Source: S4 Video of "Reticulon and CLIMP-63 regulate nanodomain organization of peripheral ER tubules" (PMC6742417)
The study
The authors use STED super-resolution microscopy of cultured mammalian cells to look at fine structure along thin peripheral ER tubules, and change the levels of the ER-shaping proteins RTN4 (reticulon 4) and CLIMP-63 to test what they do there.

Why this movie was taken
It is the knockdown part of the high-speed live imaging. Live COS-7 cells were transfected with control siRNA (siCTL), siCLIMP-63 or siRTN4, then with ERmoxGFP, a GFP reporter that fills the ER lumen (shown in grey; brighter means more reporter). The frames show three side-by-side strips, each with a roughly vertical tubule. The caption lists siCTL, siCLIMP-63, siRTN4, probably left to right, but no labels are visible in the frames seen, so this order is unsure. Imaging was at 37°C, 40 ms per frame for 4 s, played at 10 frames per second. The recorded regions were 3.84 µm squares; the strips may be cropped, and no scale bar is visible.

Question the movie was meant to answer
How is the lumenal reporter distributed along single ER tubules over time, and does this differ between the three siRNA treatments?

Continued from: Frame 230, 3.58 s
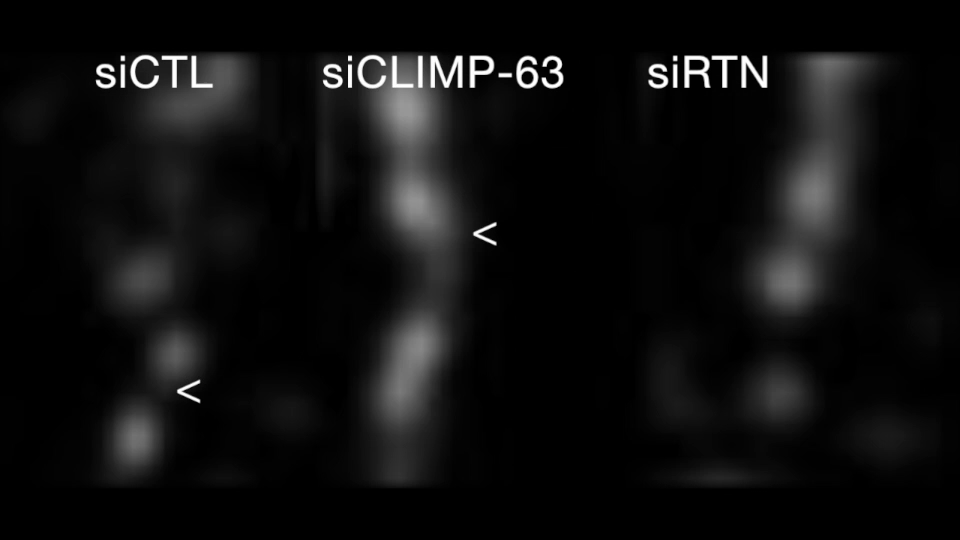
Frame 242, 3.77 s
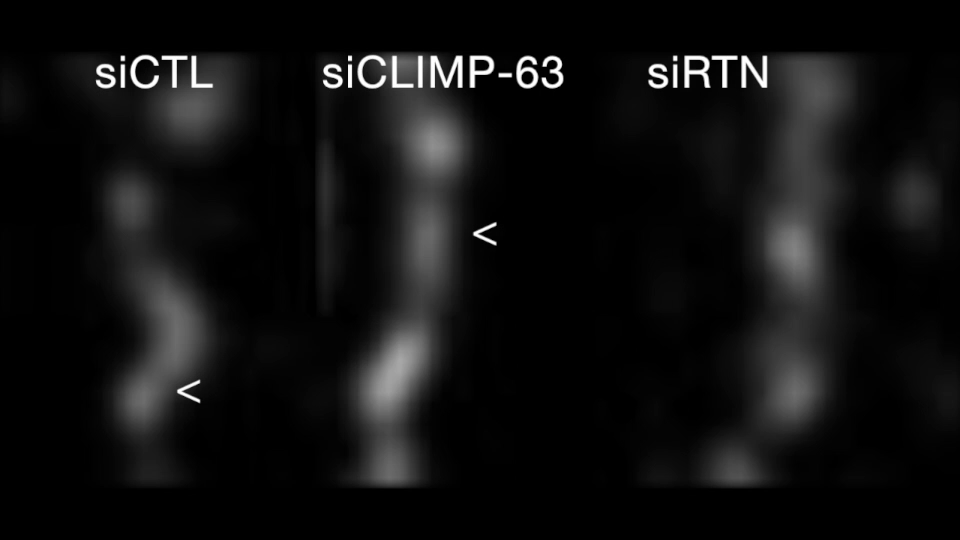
The lumen reconnects in all three tubules, again supporting swellings along continuous tubes rather than separate vesicles. The siRTN tubule's dark gap is replaced by 3.64 s with a long filled stretch ending in a broad, dim patch, and signal returns beyond its former last bead, displaced sideways. The segment there was probably narrowed or out of focus, not severed. By 3.77 s it carries two swellings joined by dimmer lumen.

The siCLIMP-63 lumen gathers into a compact bead below a dark neck at 3.64 s, opens into one continuous stretch by 3.67 s, and stays joined at 3.73 s. By 3.77 s it holds separate domains above, beside and below the arrowhead, the lowest brightest.

The control's three beads give way by 3.64 s to a faint line through the favoured site; at 3.67 s a compact bead sits just above that site, and at 3.73 s domains flank it. By 3.77 s reporter fills a connected S-shaped stretch through the site. Tubule bending contributes to that shape, so local widening and refocusing remain hard to separate. Neither knockdown stops this cycling.

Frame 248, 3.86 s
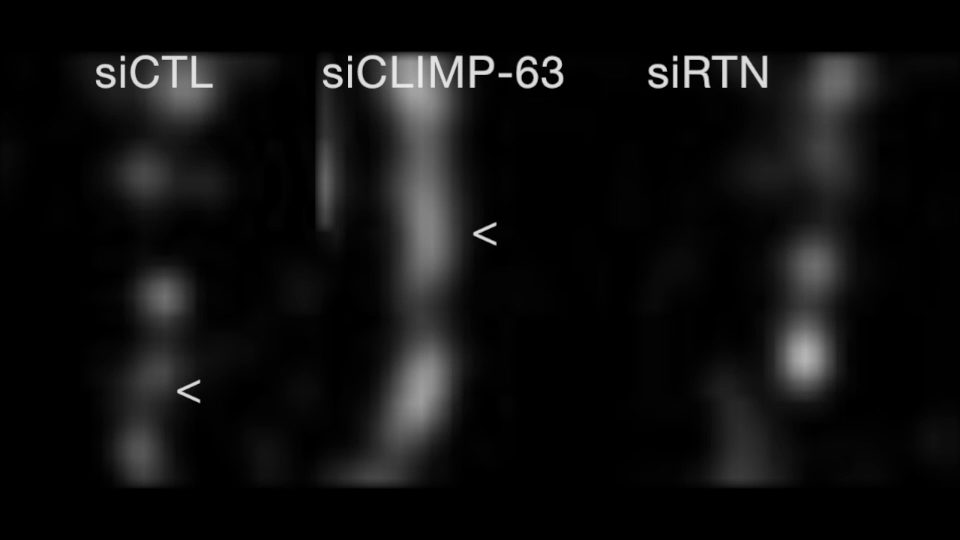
The lumen in the control and siRTN tubules goes from thin, nearly continuous filling to beads within one exposure step, while the siCLIMP-63 tubule stays largely filled. In the control, the S-shaped stretch gives way by 3.81 s to a faint, bent line with a compact bead past the favoured site. By 3.86 s it is a row of beads, with only moderate signal at that site.

The siRTN lumen evens out along most of its length by 3.81 s, then gathers into two adjacent beads, the lower one brightest, with only dim, sideways-displaced signal beyond. Soluble reporter squeezed from narrowing segments into swellings would fit, but the tubule also shifts, so refocusing probably contributes. Faint signal branching sideways at 3.81 s is gone by 3.86 s, so it may be a passing neighbour.

The siCLIMP-63 lumen merges its upper domains into one long stretch beside the arrowhead, with a dim neck before the lower domain, the layout it has returned to through most of the recording. Beading this late still shows no clear dependence on either protein.

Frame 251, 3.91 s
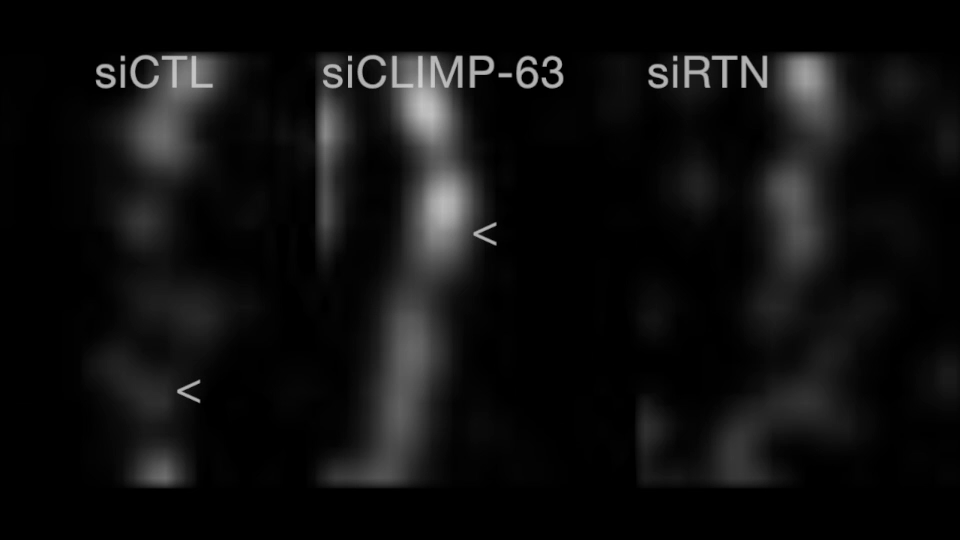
The lumen in each tubule shows a new arrangement after a single exposure step. The siCLIMP-63 tubule's long upper stretch gathers into two domains, the stronger beside the arrowhead and brighter than before. The lower domain meanwhile spreads into a longer, dimmer stretch that fills much of the former neck. Local widening above and dispersal below would fit, though the tubule also bends.

The siRTN lumen loses both adjacent beads. An elongated domain now lies higher up, with a dim tail toward a faint curved segment that runs sideways, and total signal along the tubule is also lower, as expected if part of it left focus. The beads' contents may have spread, or the tubule may have swung; whether the curved segment belongs to it is unclear.

The control's bead row gives way to faint, crooked patches around the favoured site, with fuller domains above and at the far end. The swellings remain transient in all three tubules, again without a clear treatment difference.

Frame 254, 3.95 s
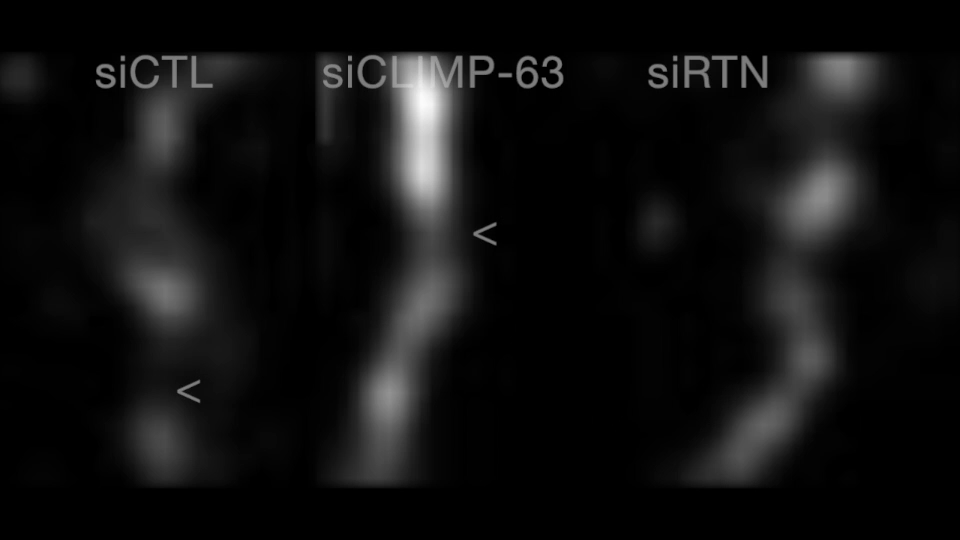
The lumen shows another redistribution after a single exposure step, most strongly in the siCLIMP-63 tubule. Its two upper domains and the neck between them become one long, reporter-rich stretch, the brightest of the recording so far, while the site beside the arrowhead thins to a dim but still connected neck. Total signal in the upper part rises, so merging alone cannot explain it: reporter may have flowed in from lumen beyond the strip, or the segment may have come into better focus. All three strips, which are separate recordings, brighten in this same step, so that coincidence or a shared display scaling weakens any reading of real inflow. The lower lumen forms a bead, and the neighbouring tubule largely leaves view.

The siRTN lumen refills into a kinked, connected tubule below a compact domain. It now runs close to where the faint curved segment lay, so that segment probably belonged to this tubule, and bending or defocus explains much of the earlier signal loss.

In the control, the favoured site is dim between a domain above and a bead below. Swellings thus remain transient, with beading after either knockdown; any subtler treatment difference would need measurements across many tubules.

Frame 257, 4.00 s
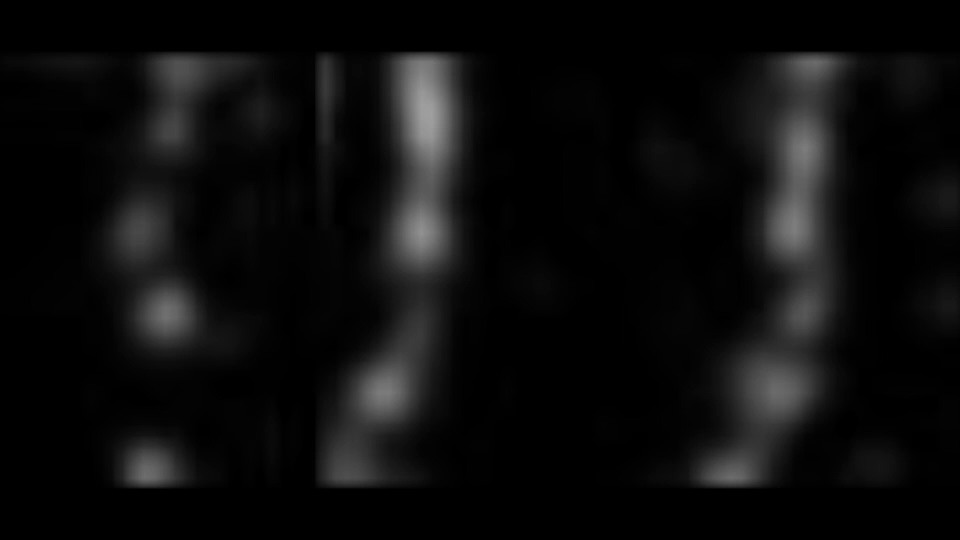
The lumen in all three tubules regroups within one last exposure step, and in the siCLIMP-63 tubule what was a neck becomes a swelling: the dim site beside the arrowhead now holds a compact domain, while the long stretch above loses much of its signal and a new neck forms below. Reporter moving down from above could fill that domain, though some may have left the strip or defocused. The lower bead stays in place, so not every swelling turns over at this pace, and the neck lies again just below the arrowhead, its usual place.

The control lumen resolves into separate beads, with the favoured site nearly dark between two of them; earlier gaps here refilled, so constriction or defocus remains likelier than fission. This site was fuller than the tubule's average in 61 of 66 exposures up to about 3.0 s but in only 12 of the last 21, so its preference weakens late. The tubule may have moved past the mark, or the wide place itself may have shifted.

The siRTN tubule straightens above and stays connected through several swellings. Beading persists to the end after either knockdown; what differs among these three tubules is how firmly the filling keeps to particular places, and one tubule each cannot say whether the treatment is the cause.

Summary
A peripheral ER tubule is a membrane tube with a continuous lumen, so a soluble reporter should collect where the tube widens and thin out where it narrows. ERmoxGFP was unevenly distributed in all three tubules from 0.00 s. Over the recording each tubule alternated between beaded and nearly continuous filling while it bent and kinked, with the fine pattern almost wholly renewed at each exposure. Beneath that flicker some places lasted. The control site at the arrowhead was fuller than its tubule's average in 73 of 87 exposures (compact at 2.81 s, in a gap at 3.06 s, filled at 3.30 s), weakening after about 3.0 s. The siCLIMP-63 tubule kept a filled stretch down to its arrowhead, a second one farther down, and between them a neck dimmer than average in 80 of 87 exposures. The siRTN tubule beaded at 2.72 and 3.30 s and reconnected across dark gaps by 3.44 and 3.64 s, and had the weakest standing pattern. Refilling favours transient constrictions in connected tubes over fission, although movement, defocus and photon noise contributed. Captioned at 40 ms, the 87 exposures probably span nearer 3.4 s than 4.

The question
Partly. Lumenal reporter occupies short domains separated by dimmer necks, and beading occurs in control, siCLIMP-63 and siRTN tubules, so neither knockdown, as achieved here, abolishes it. The fixed, time-averaged pattern accounts for about 22% of the variation along the control tubule, 38% in siCLIMP-63 and 14% in siRTN, where the middle of the profile also differs between the two halves. Arrowheads mark sites in the control and siCLIMP-63 tubules only. In the companion overexpression movie, where arrows mark stable sites, the control and RTN4a tubules are marked and the CLIMP-63 one is not. Together this suggests that RTN4 helps lumenal content stay at fixed sites and that CLIMP-63 is not needed for it. The movie alone cannot establish this: it has one tubule per treatment, no knockdown measurement and modest differences. Domain size and lifetime need many tubules, and the control was dimmer, so noise affects it more.

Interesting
First, the control and siCLIMP-63 tubules hold reporter at particular places while their fine pattern flickers. These places may have locally different membrane composition or contact another organelle. In other cells, more RTN4 goes with narrower tubules (PMC10373298), so uneven RTN4 could set where the lumen is wide. Confidence in the standing pattern is moderate, in its cause low; a fixed tilt in focus could also dim a neck. Imaging RTN4, CLIMP-63 or contact-site markers with the lumen would test it.

Second, swellings and necks appear to trade places within one exposure (siCLIMP-63, 3.95–4.00 s). Local pinching might move contents, but modelling found pinching of the observed size too weak to drive ER lumenal transport (PMC11643642), and the lack of memory between exposures is also what photon noise would give. Simultaneous membrane and lumen imaging, faster sampling, ATP depletion and fixed-cell noise controls would separate these.

Third, beads sometimes sit at bends (siRTN at 1.70 and 3.58 s; siCLIMP-63 at 3.44 s). Bending may favour widening, or a tilted segment may simply project more signal. Confidence is low. Fast three-dimensional imaging could correlate local bending with lumenal volume.

